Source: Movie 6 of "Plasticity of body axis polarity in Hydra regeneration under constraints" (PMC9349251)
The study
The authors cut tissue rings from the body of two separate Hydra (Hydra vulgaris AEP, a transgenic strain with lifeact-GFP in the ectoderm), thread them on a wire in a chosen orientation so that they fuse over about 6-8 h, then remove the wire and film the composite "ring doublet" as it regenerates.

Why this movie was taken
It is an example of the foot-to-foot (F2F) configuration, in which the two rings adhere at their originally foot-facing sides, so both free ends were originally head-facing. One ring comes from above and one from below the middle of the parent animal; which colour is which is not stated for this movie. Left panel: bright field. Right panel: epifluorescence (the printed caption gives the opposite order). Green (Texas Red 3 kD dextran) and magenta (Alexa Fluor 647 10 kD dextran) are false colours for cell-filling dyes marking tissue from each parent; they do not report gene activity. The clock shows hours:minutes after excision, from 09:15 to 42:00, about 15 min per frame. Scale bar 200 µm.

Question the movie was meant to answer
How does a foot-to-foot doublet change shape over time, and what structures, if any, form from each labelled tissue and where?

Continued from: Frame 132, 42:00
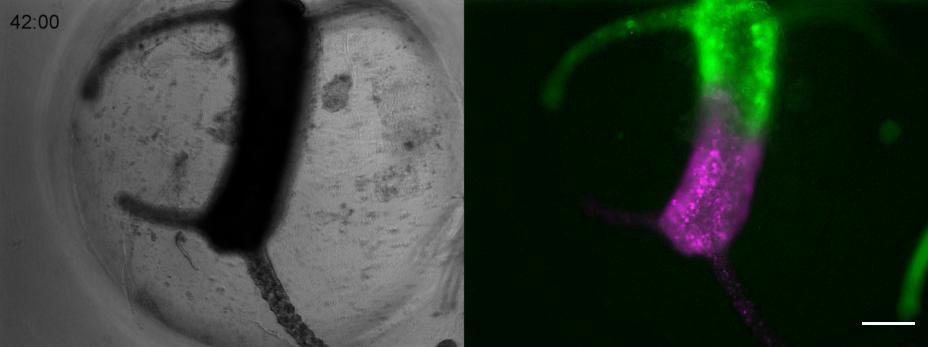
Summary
Ectoderm and endoderm, bound to a shared mesoglea, heal into one tube that muscle-like fibres and cavity fluid reshape while patterning signals build new structures. At 09:15 the rings are already one closed body with a groove at the junction, which is shallow by about 13:15. Bouts of contraction and extension run throughout, such as 11:45-12:00, 15:00-15:30 and 16:45-17:00. On a slower rhythm the body fills and empties. It loses roughly 40% of its estimated volume at 13:45-14:00, expelling cells at its Texas Red end, then swells for nine hours to over 1,650 µm at 23:15, and loses about 40% again by 23:45, when Texas Red-labelled cells appear beside that head. Smaller losses follow at 27:00-27:30 and 30:00-30:45.

The Texas Red end flares at 20:00, carries buds by 21:00 and has clear tentacles by 23:30-28:00. The Alexa 647 end bears a slender process from about 21:30, at first hard to tell from a foot. It lengthens like a tentacle, and a second projection beside it at 33:15-33:45 becomes a finger by 38:00. By 42:00 both ends carry long tentacles, while the dye territories still meet at mid-body.

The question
This foot-to-foot doublet changes from a compact body (09:15) to a bending cylinder (15:30), then to a long column with tentacles at both ends (42:00). Texas Red tissue forms one tentacled end (21:00, 28:00); Alexa 647 tissue forms the other (28:00, 33:45, 38:00, 42:00). Each lies at an originally head-facing end, so both rings apparently kept their polarity.

The answer is clear for shape, tentacle position and tissue origin. It is partial for complete heads and feet: no mouth is resolved, no foot protrudes at the junction, and the Alexa 647 end shows only two tentacles. Later foot formation or polarity change remains possible.

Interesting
1. The Texas Red end shows several buds by 23:30, but the second Alexa 647 projection is first seen at 33:15, as the body rolls. In the study's other foot-to-foot movie (Video 5) only one end makes tentacles by 40:45 and the other stays bare. The rings' parental positions may differ in head-forming capacity, known to fall with distance from the head (PMC8664257), or the first head may inhibit the second. The delay is fairly certain, its cause is not. Swap rings of known origin and image a Wnt3 reporter.

2. The dye border stays at mid-body, and no foot appears where two foot-facing ends meet. Two nearby heads may inhibit foot formation, or basal differentiation may be slow. I am confident that no foot protrudes, not that basal cells are absent. Stain for foot peroxidase, film longer, and use stable transgenic lineages, since dyes may miss sparse migrants.

3. The end that discharged cells near 14:00 made the first head, and cells were shed beside that head again at 23:45. In other regenerating Hydra, ruptures form mainly at the future head, where contracting fibres focus strain (PMC11925399), and stretch helps sustain Wnt3 (PMC8664257). The later losses here are smaller and closer together, as reported once a mouth gives way easily (PMC8664257). The volume losses are firm; that strain chose the first head, or that a mouth had formed, is a guess. Load the cavity with fluorescent beads, map exits against Wnt3 expression, and lower osmotic swelling.

